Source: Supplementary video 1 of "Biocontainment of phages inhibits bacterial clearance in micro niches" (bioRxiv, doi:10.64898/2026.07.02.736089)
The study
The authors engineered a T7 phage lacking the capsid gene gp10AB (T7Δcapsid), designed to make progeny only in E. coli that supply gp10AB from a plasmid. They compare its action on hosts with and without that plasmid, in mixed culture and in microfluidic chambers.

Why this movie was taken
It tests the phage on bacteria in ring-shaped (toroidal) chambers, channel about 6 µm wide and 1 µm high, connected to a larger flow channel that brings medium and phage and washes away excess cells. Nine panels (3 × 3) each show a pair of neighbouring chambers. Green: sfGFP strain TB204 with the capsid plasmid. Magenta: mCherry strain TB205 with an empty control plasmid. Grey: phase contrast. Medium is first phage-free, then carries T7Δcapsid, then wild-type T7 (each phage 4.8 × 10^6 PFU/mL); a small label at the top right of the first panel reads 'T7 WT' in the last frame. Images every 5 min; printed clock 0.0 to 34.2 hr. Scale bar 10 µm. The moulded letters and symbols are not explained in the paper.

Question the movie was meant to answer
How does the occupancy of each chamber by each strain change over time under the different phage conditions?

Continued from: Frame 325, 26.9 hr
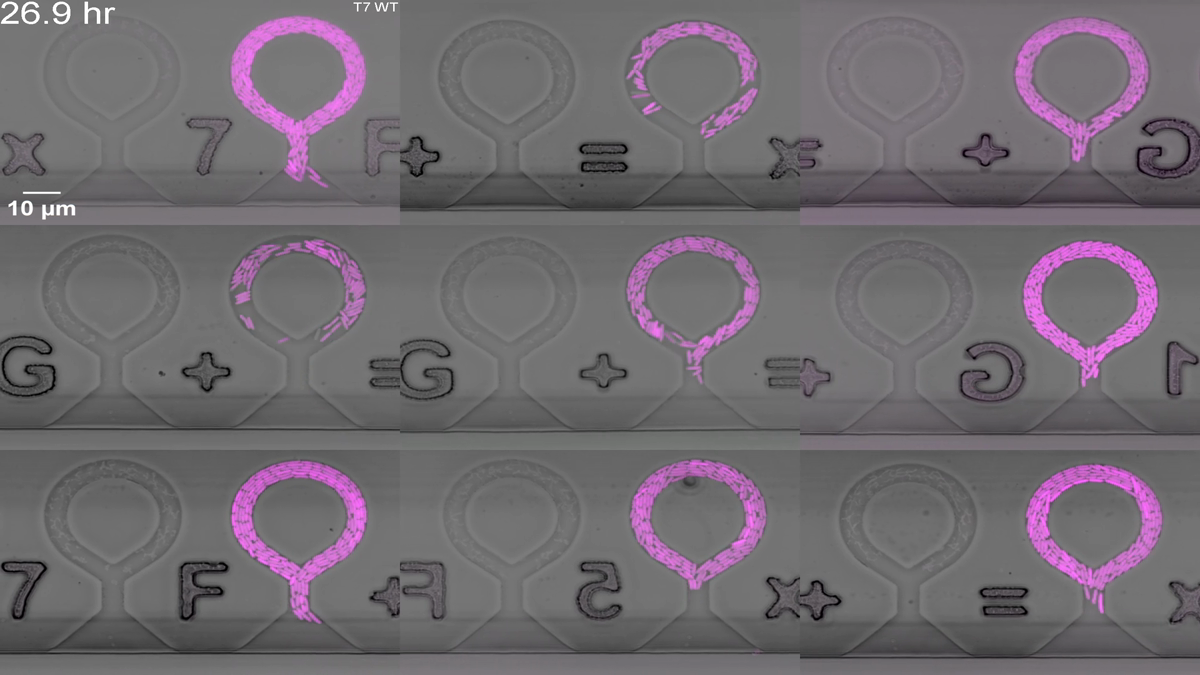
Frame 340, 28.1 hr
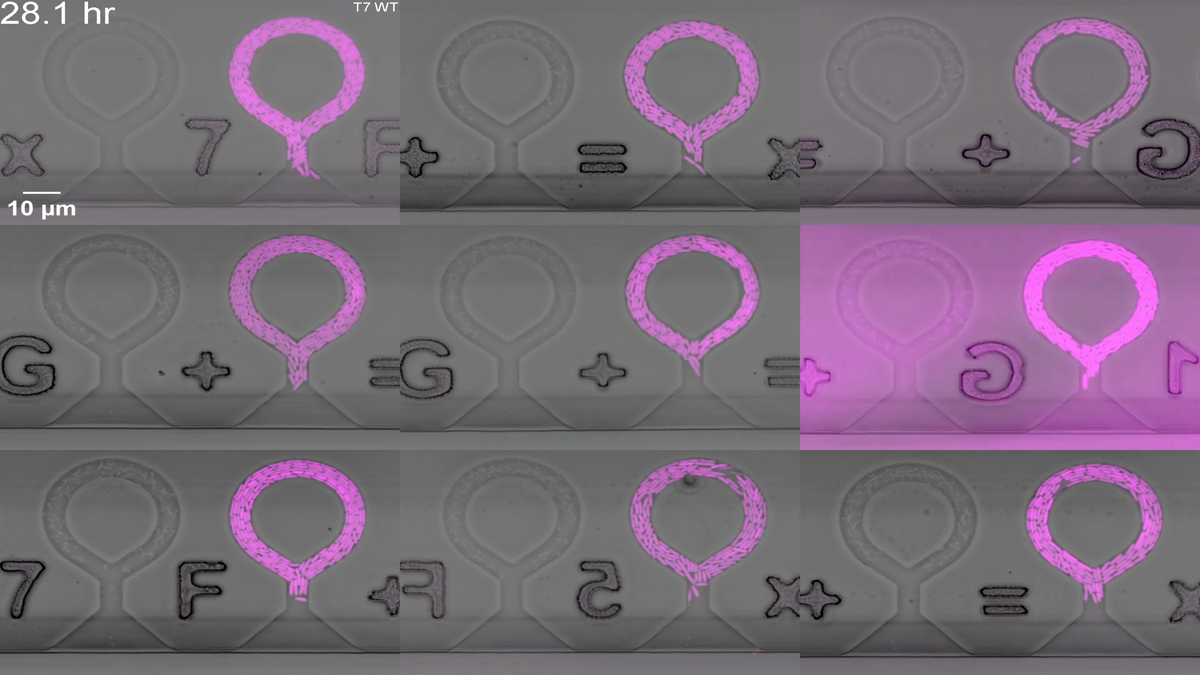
Wild-type T7 has not yet established a spreading infection: all nine mCherry rings are occupied more than an hour after it reached the medium. The once-filamentous ring and the other sparse one were both still open at 27.1 hr but nearly packed by about 27.7 hr, their survivors doubling roughly every 45 min. Such growth shows that most of these cells were uninfected. A third ring opened gaps beside its neck at 27.3 hr and closed by 27.6 hr.

This delay does not imply resistance. T7Δcapsid, at the same titre, took just under two hours to start clearing sfGFP rings, probably because productive encounters are rare. Two rings are worth following: one has lost most of its neck cells and loosened nearby, and another has a new gap opposite its neck, where washout is less likely.

The mCherry jump in one panel includes the empty background, so it does not report expression or lysis. The sfGFP rings remain empty.

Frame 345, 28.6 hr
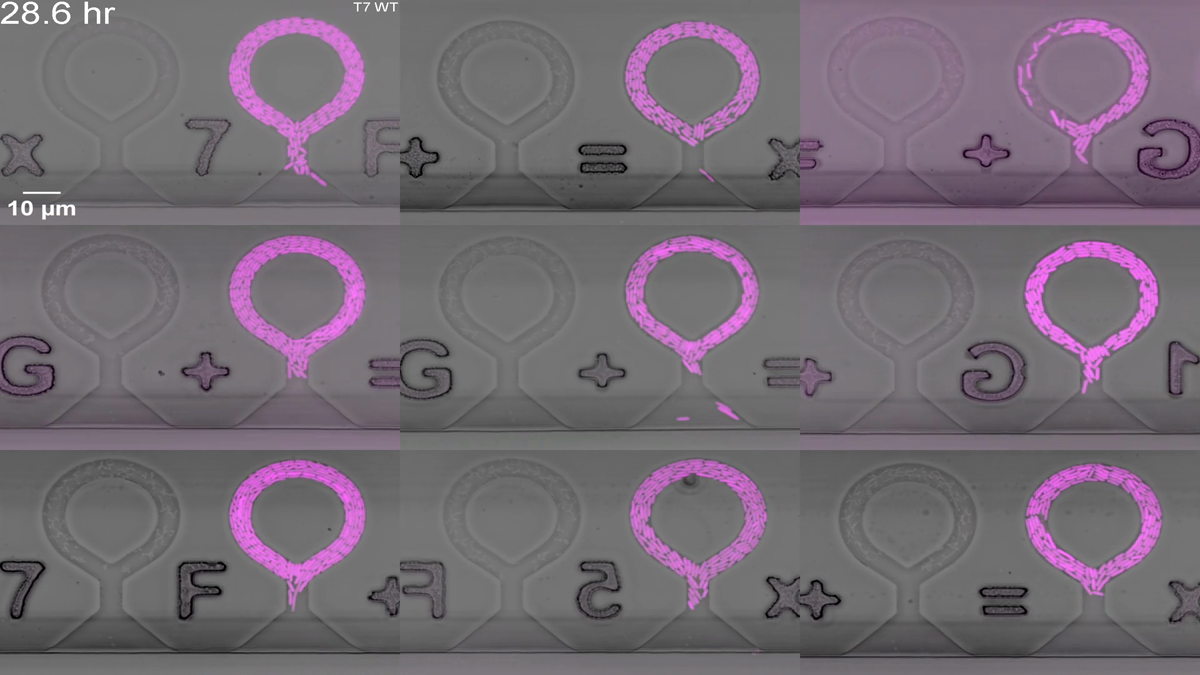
Wild-type T7 is probably now spreading through its first mCherry ring, the one I flagged for its loosened neck. The arm next to that neck thinned by 28.3 hr and lost most of its cells by 28.4 hr. Single rods were left stranded along the walls, and the arm had not refilled by 28.6 hr. The neck stayed occupied and the opposite arm stayed packed, so washout through the outlet explains this poorly. Near-synchronous lysis of neighbours infected by one earlier burst fits better, and with gp10AB in its own genome the wild-type phage needs no plasmid. It is still one ring, and mCherry rings have recovered from similar losses, so spread into the packed arm would be the real confirmation.

The other flagged ring closed its gap by 28.2 hr and remains well filled, so it has no established infection. The other mCherry rings remain full apart from small gaps, with a few cells expelled into the flow channel. The sfGFP rings remain empty.

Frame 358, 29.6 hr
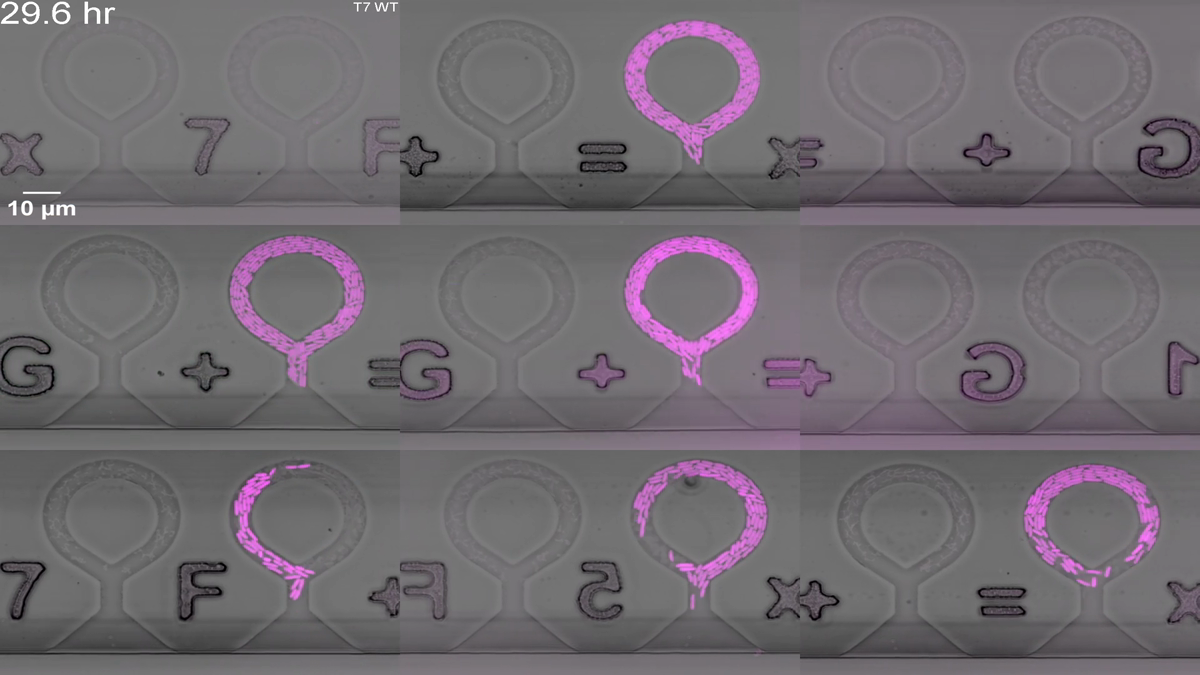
Wild-type T7 is now sweeping through the mCherry strain: three of nine rings are empty. The first ring supplied the confirmation I asked for, as loss spread from its thinned arm into the packed one by 28.7 hr and the ring was empty by 29.1 hr. The third behaved alike: cells beside its neck went by 29.0 hr, two-thirds of the ring held until 29.2 hr, and it was cleared by 29.6 hr. In both, about 20 to 25 min separate the first loss from the collapse, much as in the sfGFP rings, so one cycle of released phage probably links them. Another ring went from packed at 28.7 hr to some 15 to 20 rods at 28.8 hr; all were gone by 29.5 hr, leaving granular residue. Such synchrony suggests that an unseen earlier burst infected nearly every cell.

A fourth ring lost one arm between 29.2 and 29.4 hr and has kept the other since. A filament in the lost arm outlasted its neighbours by about 5 min, then vanished too. Two more rings have new gaps, still ambiguous because similar gaps have closed before. Three remain packed.

These cells were therefore still susceptible after about 20 hours with T7Δcapsid, so their persistence probably reflected missing gp10AB rather than resistance.

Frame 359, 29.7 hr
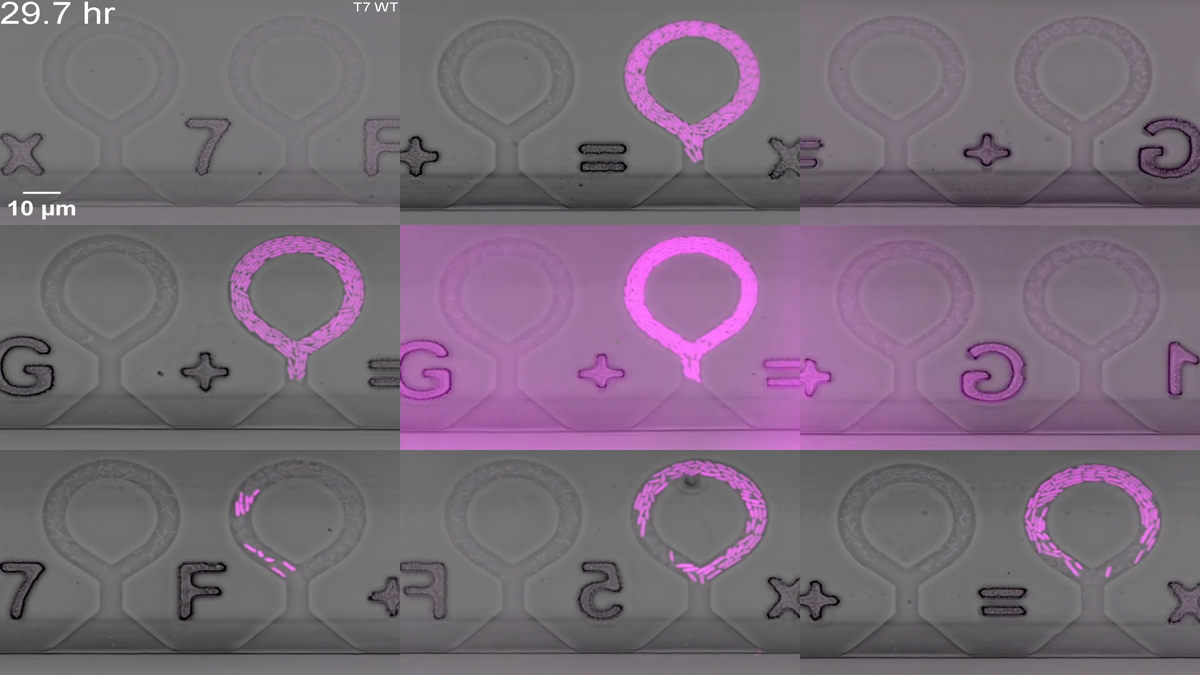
Wild-type T7 has almost finished off the fourth mCherry ring. Within about 5 min, most cells along its surviving arm and all those in its neck vanished, leaving two small clusters stranded along the wall. So many losses in a fraction of one T7 cycle suggest that these cells were infected at nearly the same time, probably by phage released from the arm that cleared earlier.

One of the two ambiguous rings now looks infected. The gap on one arm has not refilled, and cells are also missing from within the previously packed opposite arm, while many neighbours remain nearly in place. Scattered loss far from the outlet favours lysis over washout, though its emptied neck could reflect either. The other gapped ring has lost a few more rods around its neck and remains undecided.

Three rings stay packed; the brightening in one includes its empty background, so it does not report expression. No sfGFP ring has regrown.

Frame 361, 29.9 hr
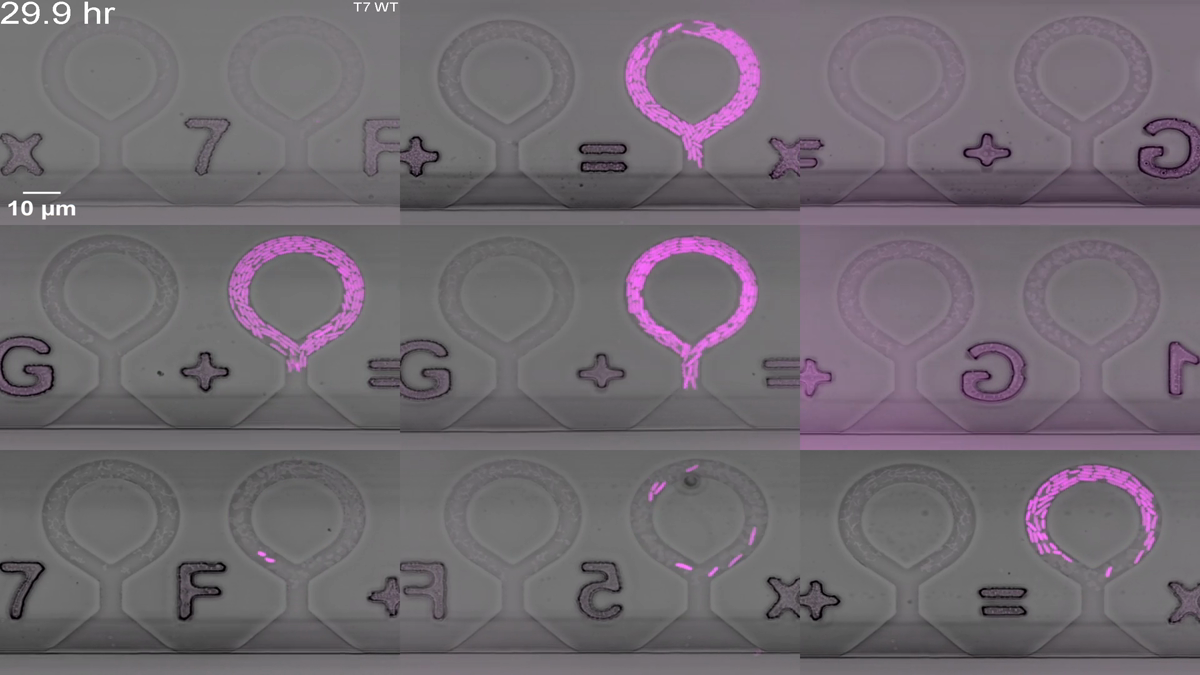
Wild-type T7 has now nearly destroyed the ring I called infected. Most of its packed mCherry cells disappeared within about 5 min, from both arms and far from the outlet, and by 29.9 hr fewer than ten rods remain scattered along the walls. Cells cannot be replaced by division that fast, and a loss this abrupt fits an earlier burst seeding most of the population, which then lysed nearly in step. The last rods were probably infected somewhat later. The fourth ring has dwindled to a pair of rods.

A new focus may have started in a previously packed ring. Its cells opened a gap opposite the neck by 29.8 hr, and this is still open, with a few rods stranded in it. Lysis is likelier than washout at that distance, but similar gaps have closed before.

The ring with the emptied neck has neither refilled nor collapsed, so it stays undecided. Two other rings remain packed, probably because no productive infection has yet spread in them.

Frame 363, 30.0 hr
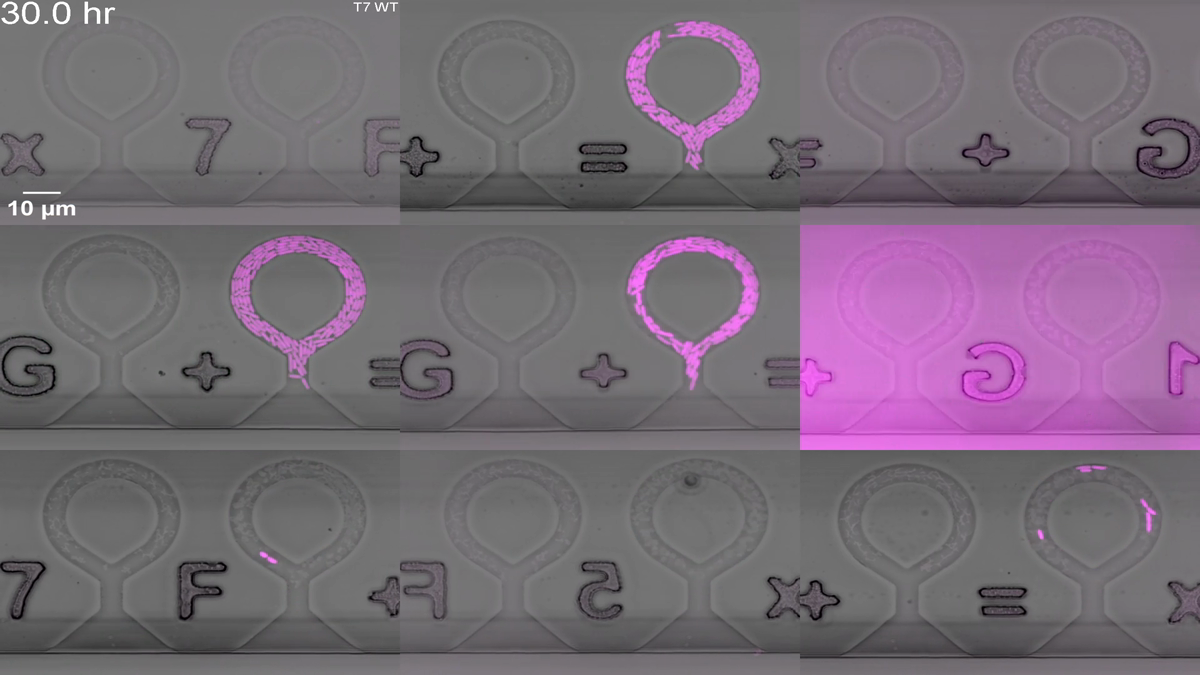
Wild-type T7 has settled the fate of the undecided ring: its emptied neck now looks like early infection. Within about 5 min the mCherry cells thinned along both arms, while the part opposite the neck stayed fairly well filled. About 5 min later nearly all of that had gone too, leaving a handful of stranded rods. This staggered loss, from the neck side inward, probably reflects slightly earlier infection nearer the outlet, with one burst of phage seeding the rest.

The ring that held fewer than ten rods is now empty, making four cleared. The pair of rods in another ring persists, perhaps infected late or not yet adsorbed.

The suspected focus opposite a neck has partly closed, which weakens my reading of lysis there. Instead, a previously packed ring has thinned to nearly single file along part of one arm while its neck stays occupied, so infection may be starting there. The third remaining ring is still full. The flooded signal in an empty panel includes its background and is not reporter expression.

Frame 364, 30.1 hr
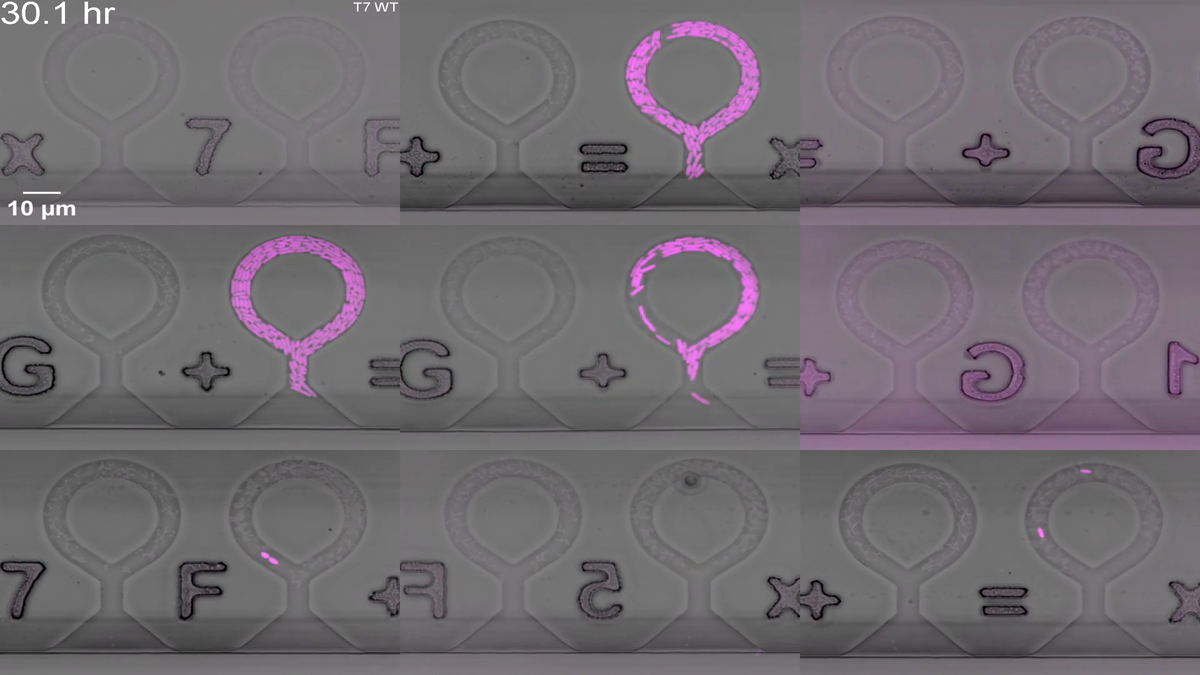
Wild-type T7 is probably spreading in the ring whose arm had thinned. In about 5 min, the file of mCherry cells along that arm has broken into a few separated rods, and gaps now reach into the part opposite the neck, while the other arm stays packed. Cells still plug the neck and one rod lies just outside it, so some washout is possible, but one-sided loss extending deep into the ring fits infection passing between neighbours better. As in the first cleared ring, loss from the packed arm would confirm it.

The ring that collapsed at 30.0 hr has gone from a handful of rods to two. The lost rods lay far from the outlet, so they probably lysed in place as late-infected cells. The pair in another ring persists.

The ring with the suspected focus has only a narrow gap left and cells fill its neck, so growth is still replacing losses there. The remaining ring is fully packed, with no sign of infection.

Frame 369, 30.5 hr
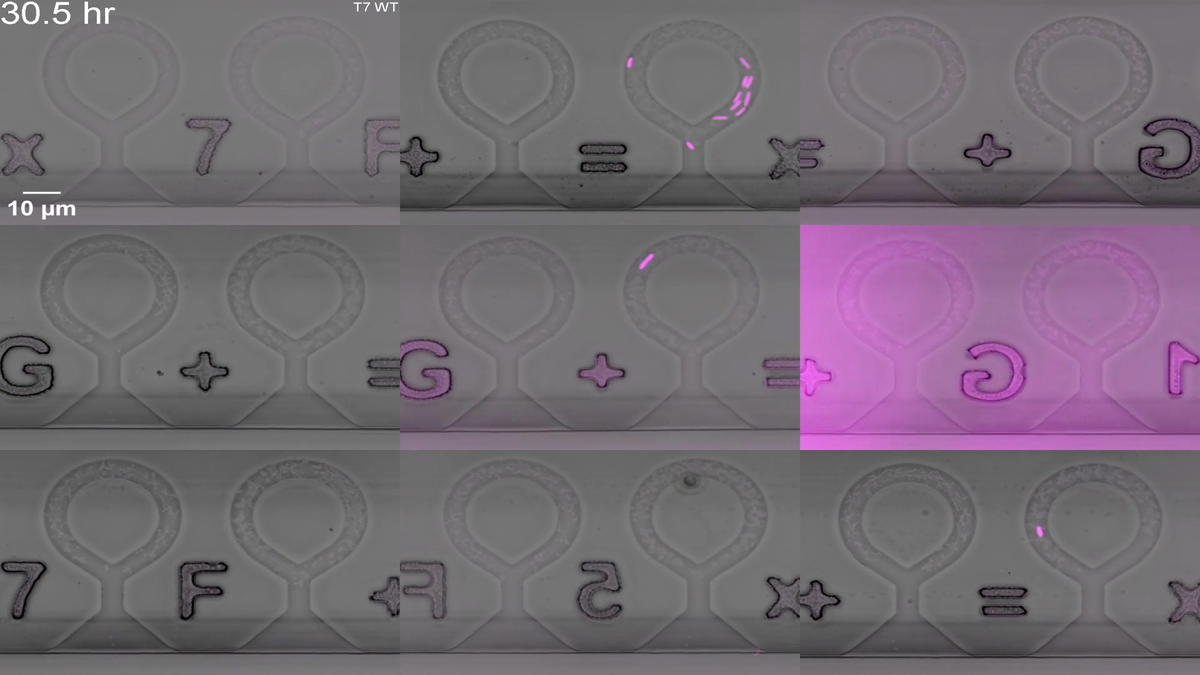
Wild-type T7 has now brought down the last three populated mCherry rings. The packed arm I was watching supplied the confirmation: it held until 30.2 hr, then broke up within about 10 min, leaving one rod now.

The ring I called free of infection was still packed at 30.2 hr, had thinned all round by 30.3 hr, lost its neck side and one arm by 30.4 hr, and is now empty. Its cells were therefore probably already infected while looking normal, because T7-infected rods stay intact until they lyse.

The ring with the narrow gap also collapsed from 30.2 hr, leaving about ten rods, mostly in one arm. Its 29.8 hr gap may have been the first burst after all, about one T7 cycle earlier; I read its partial closure too optimistically.

The persistent pair vanished between 30.2 and 30.3 hr. Six mCherry rings are empty, and the other three hold only remnants, two of them single rods.

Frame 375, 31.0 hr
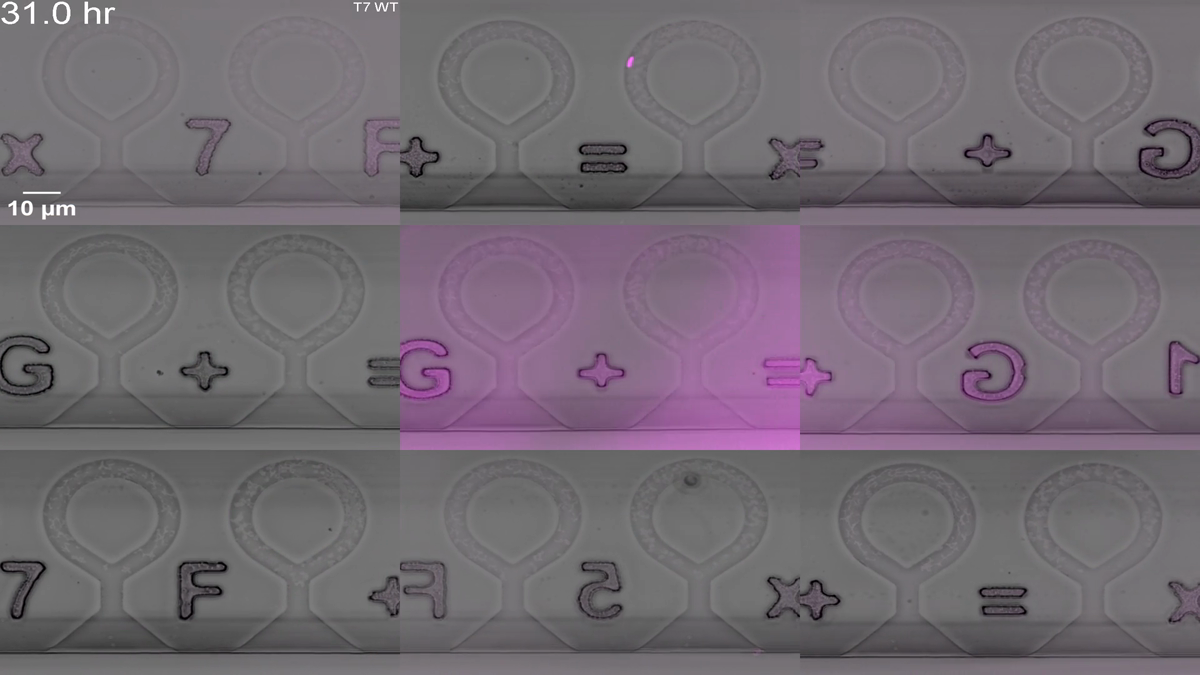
Wild-type T7 has all but eliminated the mCherry strain: eight of nine rings are now empty, and the ninth holds one short rod. Its cluster of about ten rods fell to two within about 5 min, by 30.6 hr. So abrupt a loss, mostly within one arm, fits cells infected by the same earlier burst and lysing nearly together. One of the single rods elsewhere also vanished by 30.6 hr.

The last stragglers went more slowly. Another single rod lasted until 30.9 hr and was gone by 31.0 hr, as was one of the final pair. These cells stayed in place with open space around them, yet neither divided nor visibly lengthened. That suggests late infection that had already shut down host growth, rather than resistance. The remaining rod could instead be an uninfected, non-growing cell or an intact dead one; regrowth would be needed to call it a resistant survivor. The sfGFP rings remain empty.

